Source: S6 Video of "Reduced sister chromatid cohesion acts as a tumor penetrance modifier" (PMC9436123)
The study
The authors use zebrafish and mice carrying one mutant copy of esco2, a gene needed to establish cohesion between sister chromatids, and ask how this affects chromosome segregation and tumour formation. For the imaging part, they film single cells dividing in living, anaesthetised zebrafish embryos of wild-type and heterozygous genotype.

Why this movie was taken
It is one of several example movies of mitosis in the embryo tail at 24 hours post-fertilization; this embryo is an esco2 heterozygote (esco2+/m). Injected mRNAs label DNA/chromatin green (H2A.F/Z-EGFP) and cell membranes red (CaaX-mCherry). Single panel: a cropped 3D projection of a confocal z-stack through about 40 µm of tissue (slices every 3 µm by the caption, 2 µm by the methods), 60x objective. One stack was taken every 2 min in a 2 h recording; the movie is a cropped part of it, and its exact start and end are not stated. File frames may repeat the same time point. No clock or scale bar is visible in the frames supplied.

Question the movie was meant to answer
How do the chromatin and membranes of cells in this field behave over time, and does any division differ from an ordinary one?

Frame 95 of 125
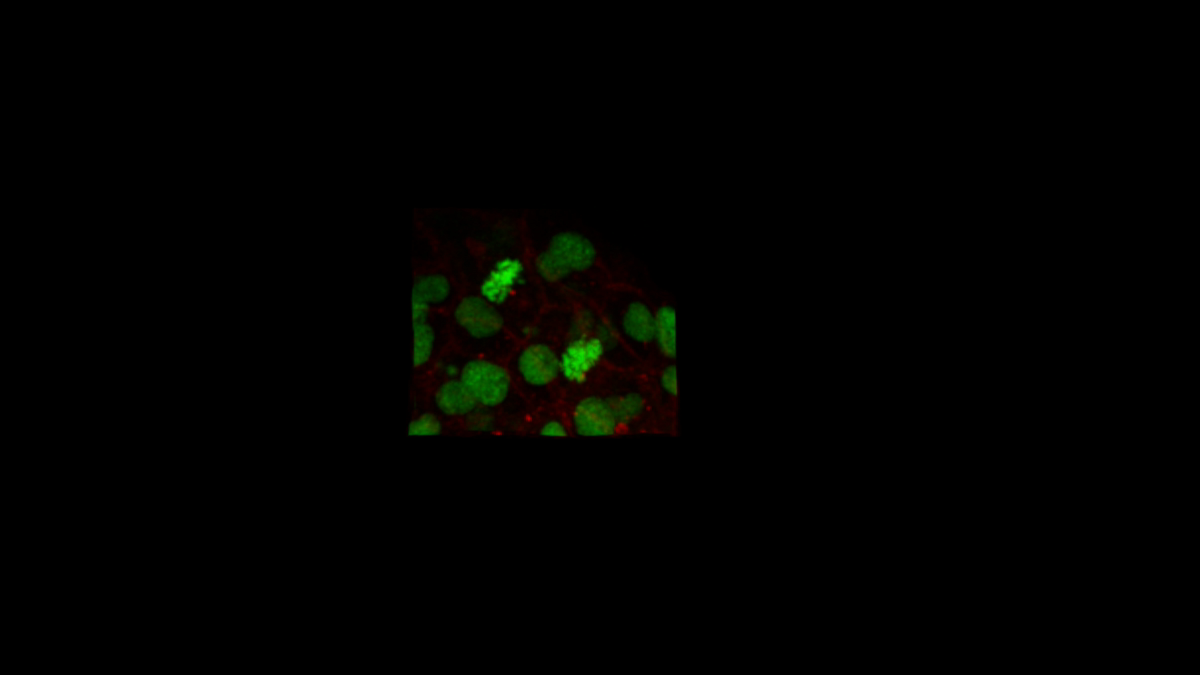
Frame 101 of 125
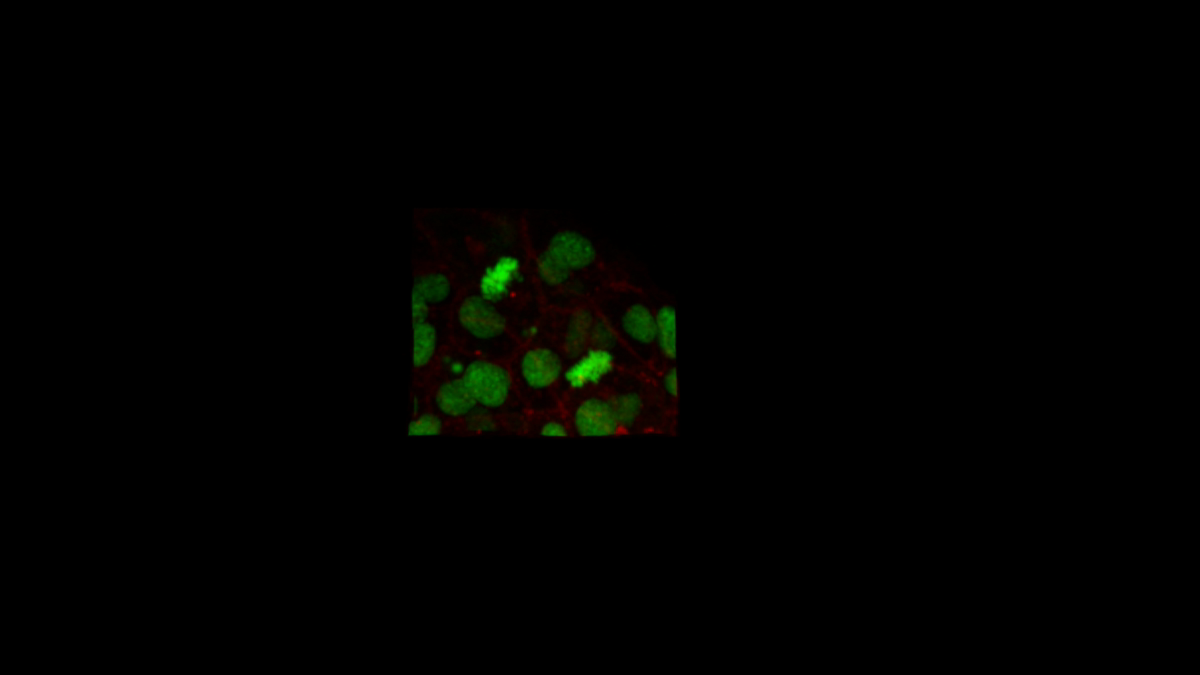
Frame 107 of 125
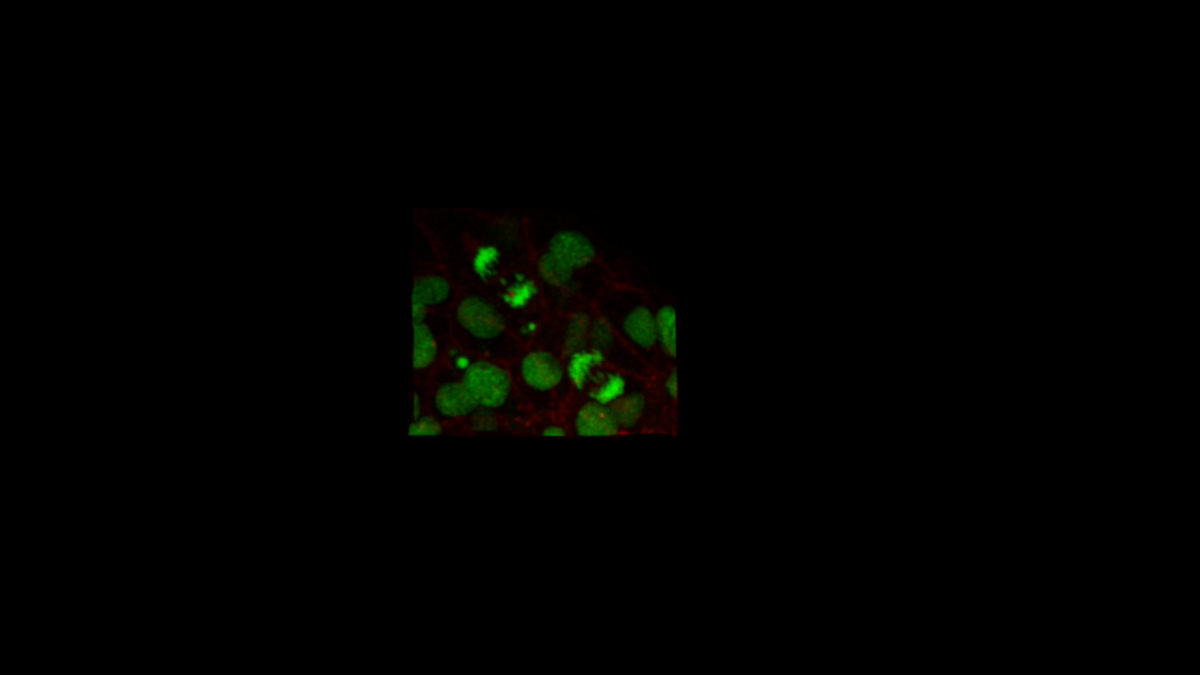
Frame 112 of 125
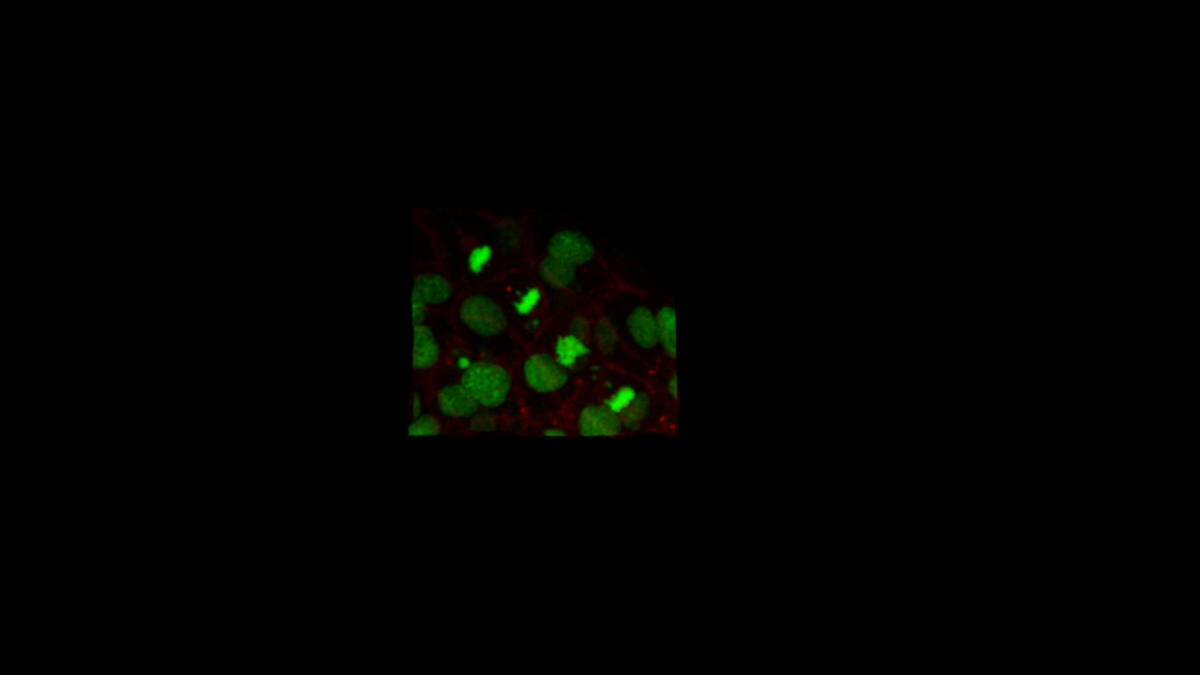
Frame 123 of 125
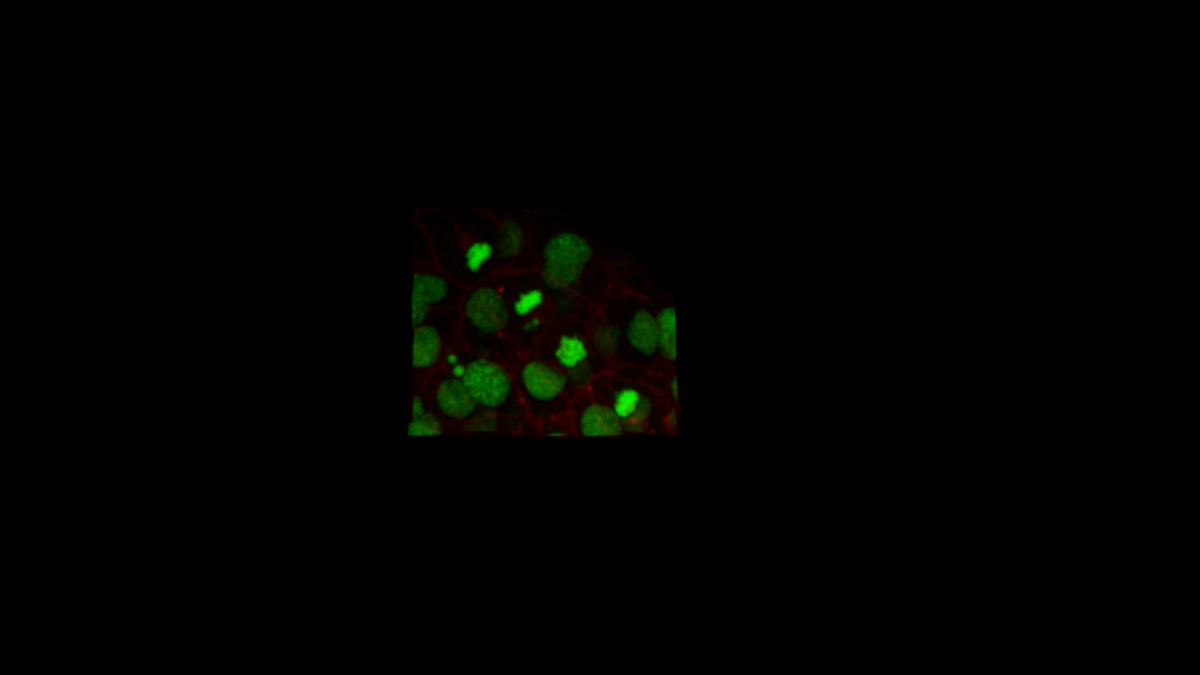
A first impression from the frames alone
The upper cell starts anaphase with a small chromatin piece still off its plate, and two pieces then lag. Frames: a small piece flanks the plate at 95 and 101. By 107 the plate has split and two separate pieces lie near or between the sets; only one small piece is distinct at 112 and none by 119. Knowledge: an unattached kinetochore normally holds back APC/C, whereas merotelic attachments or acentric fragments need not. Inference: the piece either satisfied the checkpoint although misplaced, had no kinetochore, or was merely a protruding arm. This is the most direct candidate segregation error here, but reduced Esco2 cannot be shown to cause it.

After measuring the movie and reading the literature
Late chromosome pieces seen briefly during one division
In one dividing cell of an esco2-heterozygous zebrafish embryo, one loose and one attached piece of chromosome trailed at the start of separation and were not visible as separate pieces four minutes later, but the piece noted beforehand looked joined to the plate, as similar knobs do in other divisions, including the wild-type one.

When a cell divides, its chromosomes line up in a plate before the copies are pulled apart. The first reader saw a small piece off the plate of the upper cell just before separation, then two lagging pieces.

What cannot be tested comes first. Chromatin alone, in projection, every 2 min, cannot show attachment, checkpoint state, a missing kinetochore or a role for Esco2. Those parts of the interpretation stay open.

The claim concerns one cell in five distinct images. A green knob does stand beyond the plate at frames 95 and 101, but the signal between it and the plate never falls below 40, against about 1 in cytoplasm. A rod that is plainly loose at frames 72-83 gives 2-3 by the same test. Knobs of this kind appear in the last two images before anaphase in 3 of 4 divisions measured, including the single wild-type one. The knob is therefore poor evidence of an error, although overlap in depth could hide a gap.

At 107 one piece is detached midway between the sets; a second is joined to the lower set. At 112 one joined knob remains, and none at 118. So lagging is real: one detached and one tethered piece. Detached anaphase pieces occur in 2 of 4 measured divisions, both in this movie; the neighbouring cell has three at 112.

Where the detached piece went is uncertain. Its sideways position matches the knob at 112, but the tethered piece is nearer to that knob, and total signal falls rather than rises in the lower set between 107 and 112. Compaction affects these sums. The daughters end within 0.4% of each other, but projected sums cannot exclude an exchanged chromatid. Two small green bodies beside the lower daughter, present before anaphase, persist to the end and are unassigned.

The early knob and the tethered piece at 107 lie within about 3 px of each other while the set passes, with little drift. That allows a chromosome that failed to move on time, but identity across images is inferred.

The source paper already calls this movie a fusion with multiple lagging defects, with micronuclei/aneuploidy as fate. That fate is not what I see for these two pieces, but may concern the two bodies or the other cell. Homozygous mutants show lagging in 37% of divisions, and late alignment is known to lead to lagging in cultured cells. What remains is a piece-by-piece description of one reported event.

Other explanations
1. Truly misaligned chromosome at anaphase onset that then lags as A (about 10%). For: knob and A stay within about 3 px at 95, 101 and 107 while the lower set passes, local drift 0.4 px or less. Against: never detached; A is brighter (94) than the knob (52); similar knobs precede anaphase in 3 of 4 divisions.
2. Trailing arms only, no lagging chromatid (about 15%). For: A and the 112 knob are tethered. Against: B is detached; but a thin dim link below detection is possible.
3. Acentric fragment (about 5%). For: small and late. Against: nothing specific; untested.
4. Pieces persist as micronuclei, hidden behind the lower mass (about 5%). For: the paper's stated fate. Against: none visible at 118 or 123 apart from the two bodies that predate anaphase.
5. The knob is the rod of 67-83 returning: unlikely. A bump is already at that side of the plate at 78-83 before the rod vanishes at 90, and the authors read the event as transfer between cells. Plate signal could not decide.
6. Debris or splice artefact: rejected.

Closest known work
Nearest: PMC9436123 (source, opened): lagging already reported for this movie. Left as new: only the per-piece description in one cell.
PMC4527282 (opened): same imaging in homozygous esco2 mutants; 37% of divisions on average have lagging chromosomes (10 of 15 one chromatid) that form micronuclei; 0 of 11 wild-type divisions erroneous. Differs: homozygous, and the pieces become micronuclei.
PMC6359495 (opened): late-aligning chromosomes lag more often, cultured cells, tracked chromosomes.
PMC10035514 (opened): misaligned chromosomes can persist through anaphase onset in breast cancer cells and form fewer micronuclei than lagging ones.
PMC8668953 (opened; commentary): 18% of human cells have 'lazy' kinetochores, with an early-anaphase correction mechanism.

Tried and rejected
Splices and drift. Debris by colour. Following the vanished rod by plate totals: both plates fluctuate by more than one chromosome. Following B by daughter totals: came out against gain by the lower mass, but not decisive. Matching B to the 112 knob by redness: discarded, as it mostly follows local haze. The threshold-45 counter cuts necks and is not used to claim separation; by saddle the wild-type piece at frame 150 is intermediate (peak 68-78, saddle 18), so my earlier 'detached' was too strong. The two bodies near (530,328) remain unassigned.

